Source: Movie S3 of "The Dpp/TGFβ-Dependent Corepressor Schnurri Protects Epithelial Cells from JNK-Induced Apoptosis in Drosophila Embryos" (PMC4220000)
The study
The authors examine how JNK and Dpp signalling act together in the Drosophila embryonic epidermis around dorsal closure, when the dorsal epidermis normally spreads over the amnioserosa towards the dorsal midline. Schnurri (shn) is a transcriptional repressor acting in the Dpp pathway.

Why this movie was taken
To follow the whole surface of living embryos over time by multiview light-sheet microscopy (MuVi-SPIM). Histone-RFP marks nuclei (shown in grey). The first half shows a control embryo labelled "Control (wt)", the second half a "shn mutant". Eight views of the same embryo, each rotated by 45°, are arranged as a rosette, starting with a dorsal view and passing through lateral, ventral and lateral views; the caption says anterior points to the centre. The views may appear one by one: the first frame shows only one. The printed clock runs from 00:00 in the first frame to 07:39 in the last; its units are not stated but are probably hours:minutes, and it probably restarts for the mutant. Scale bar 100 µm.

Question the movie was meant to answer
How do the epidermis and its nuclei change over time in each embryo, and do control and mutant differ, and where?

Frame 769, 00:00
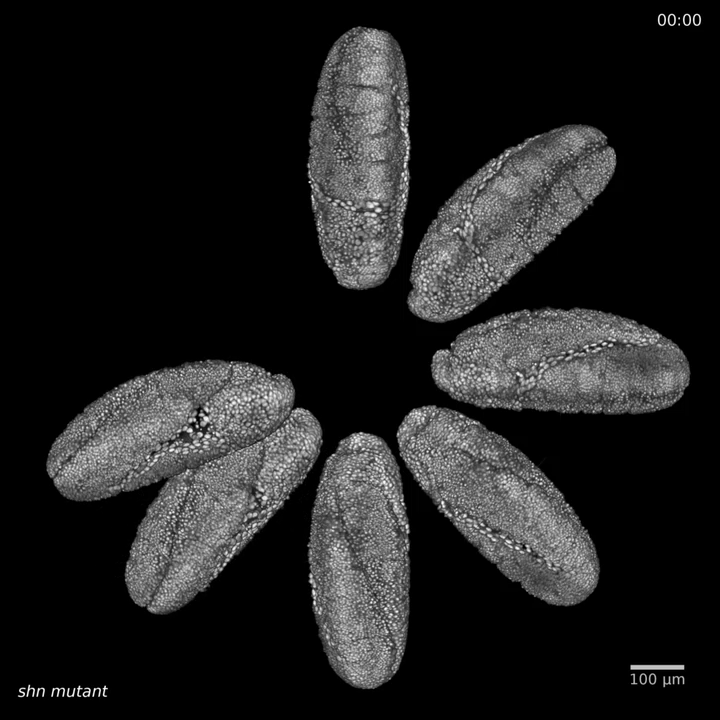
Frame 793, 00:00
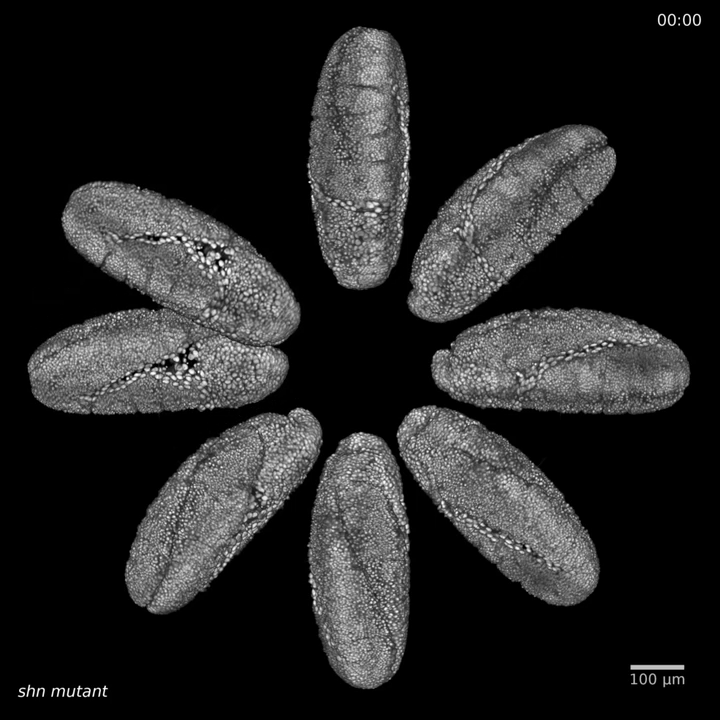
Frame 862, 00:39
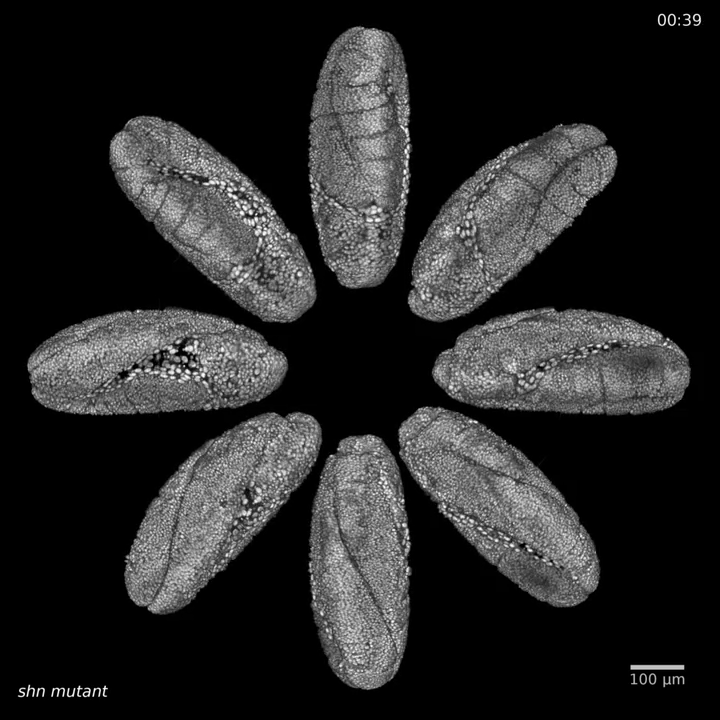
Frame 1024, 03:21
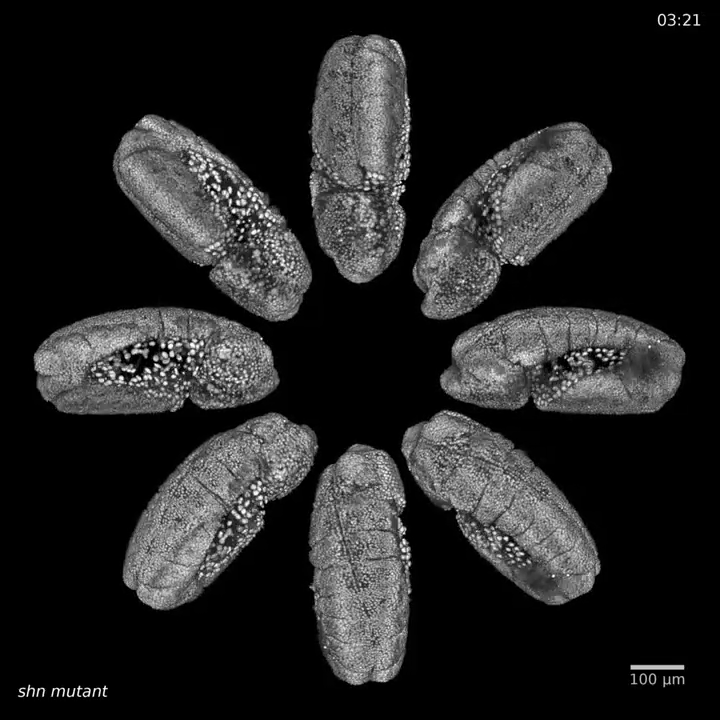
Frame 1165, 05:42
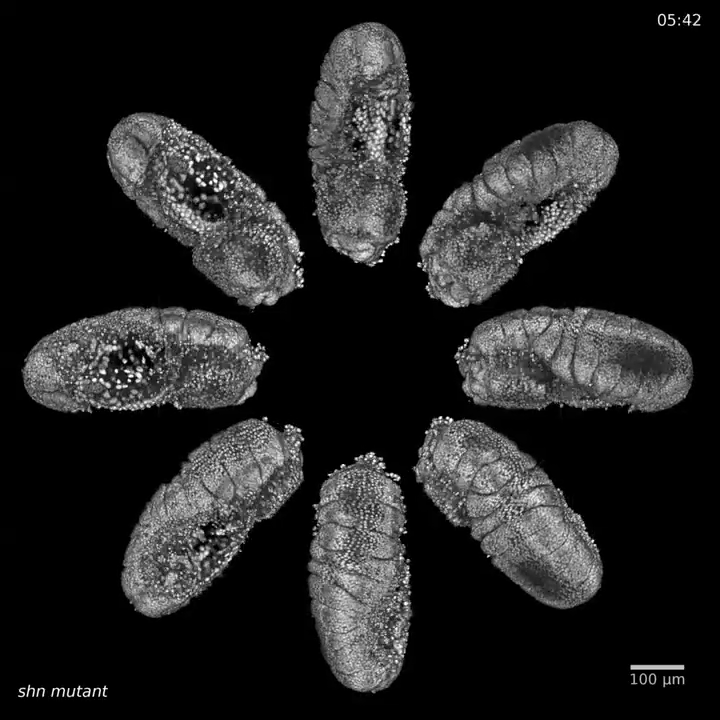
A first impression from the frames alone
Segmentation proceeds while germ-band retraction stalls for hours, then retraction runs in one late burst. Seen: the control tail reaches the posterior end by about 00:51. The mutant tail stays far forward while furrows deepen and spread, then withdraws mainly between 03:30 and 04:50. Even allowing for a younger start, furrowing and retraction are out of step. Inference: furrow formation is independent of retraction. The late burst suggests a resistance was overcome or the embryo untwisted, rather than that the motor was missing.

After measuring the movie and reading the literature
Mutant fly embryo filmed younger, then retracts slowly
In one mutant embryo the tail seems to stall and then spring back mainly because its recording begins at a younger stage than the control's; once it moves it does so gradually and about half as fast as in the one control, possibly with a lag of up to about an hour.

In a fly embryo the germ band first folds forward over the back, stays there for a few hours, then retracts to the posterior end. The first reader saw the shn tail stay forward for hours while furrows formed, then withdraw in one burst, and inferred that a resistance had been overcome. Everything here rests on one mutant and one control, and the control is never filmed at the extended stage, so an exact stage match is impossible.

The pixels support the long forward phase. The shn film starts with an extended germ band (tail about 0.7 embryo lengths from the posterior end), whereas the control film starts in mid-retraction at 0.42. Much of the forward phase is therefore the ordinary extended stage. The paper allows for this: Figure 4 times its panels from the beginning of retraction. Matching mutant panels back to the movie puts that zero near 01:30 (approximate).

There is no burst. The mutant edge drifts from about 02:20, accelerates smoothly, peaks at 0.34 embryo lengths per hour and tapers after 04:45. The control peaks at 0.68. Patch correlation gives a similar twofold difference. Going from 0.42 to 0.19 takes 24 min in the control and about 65 min in the mutant.

Some measurements speak against a pure stage offset. The ventral midline groove fades when the mutant tail is still at 0.61-0.55, against 0.42-0.19 in the control, a lag of roughly 30-65 min. The authors' own zero gives about an hour. A modest lag is thus as likely as not; a stall of hours is not supported.

The furrow claim is undecided. Partial furrowing (3-3.5 counted) is present at 72-120 min with the tail forward, but the full count (4-5.75) comes only during late retraction. Grooves on an extended germ band are ordinary in wild type (established knowledge), and the depth measure failed.

The germ band is truly twisted: the ventral midline tilts by about 20-32 degrees until 03:24 and is straight by 03:48, as retraction speeds up. Whether twist brakes retraction, or retraction straightens the twist, is untested. Later debris, damaged amnioserosa and unknown temperature are further untested causes.

The passages read never mention slow retraction or twist, though Figure 4L shows the tail forward at 96 min; a fixed shn embryo in Figure 4B has retracted. The nearest opened paper, on hindsight, reports failed retraction with amnioserosa death.

Conclusion: stall-and-burst is mainly a staging artefact. What remains is roughly twofold slower retraction in one twisted mutant, needing several shn embryos filmed with siblings from the extended stage at known temperature.

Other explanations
1a. Hours-long stall, then release (first reader). For: tail forward for hours, partial furrows at 72-120 min. Against: smooth onset, peak speed below control, authors' zero near 01:30, residual lag at most about an hour. Probability 0.08.
1b. A real lag of up to about an hour in reaching mid-retraction. For: midline groove and authors' staging both give it. Against: one embryo of each kind, one noisy landmark, by-eye control placement; groove loss could itself be altered in the twisted mutant. Probability 0.5.
2. Twist as a mechanical brake. For: tilt falls from about 20 deg to near 0 at 204-228 min as retraction speeds up. Against: the edge drifts from about 02:20 while still twisted; untwisting may be the result of retraction. Untested. Probability that twist contributes 0.35.
3. Damaged amnioserosa or dorsal epidermis. For: debris and disorder by 04:30-05:00, tail edge stops short. Against: many amnioserosa nuclei persist during retraction. Untested. Probability 0.35.
4. Cooler or slower specimen. For: light-sheet temperature not found in the Methods passages read. Against: would slow all events; no independent rate was measured. Probability 0.2.
1b-4 are not exclusive.

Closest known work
Nearest: PMC6945037 (opened): hindsight mutants fail or only partly complete germ band retraction, with early amnioserosa death. Same kind of defect; different gene, scored at end point, and here retraction largely completes.
PMC4220000 (opened): source, same embryo; times given from retraction onset, no tail plot, speed or twist.
PMC9574642 (opened): review; retraction needs the amnioserosa, U-shaped-group loss impairs it, Dpp signals to the amnioserosa and hnt/ush rise there. Gives a plausible route; no shn data in the passages read.
PMC3998915 (opened): wild-type staged time-lapse; maximum extension, retraction onset and retracted are separate landmarks, scaling with temperature.
PMC8918137 (opened): Drosophila forms both segmental and transient parasegmental grooves; not timed against retraction.
PMC12204166 (opened): tkv dorsal closure mechanics; 'retraction' hits concern laser cuts.
The 1995 shn papers (Arora, Grieder, Staehling-Hampton) were not available to open and may describe retraction.
Left as new: only a twofold slower retraction and a resolving twist in one shn embryo.

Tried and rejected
Furrow-depth index: rejected in the mutant, contaminated by embryo edge and tilt. Claim that furrows keep normal step with retraction: withdrawn, because the mutant count already reaches 3-3.5 at 72-120 min with the tail forward and no extended-stage control exists. Matching Movie S4 to the main movie: convincing only for mutant column 3 (r = 0.92), weak for mutant column 2 (r = 0.45), unconvincing for mutant column 1 and for the control, placed by eye. Replication in Movie S2: tail not visible. Three searches on germband twist or retraction returned nothing directly relevant.

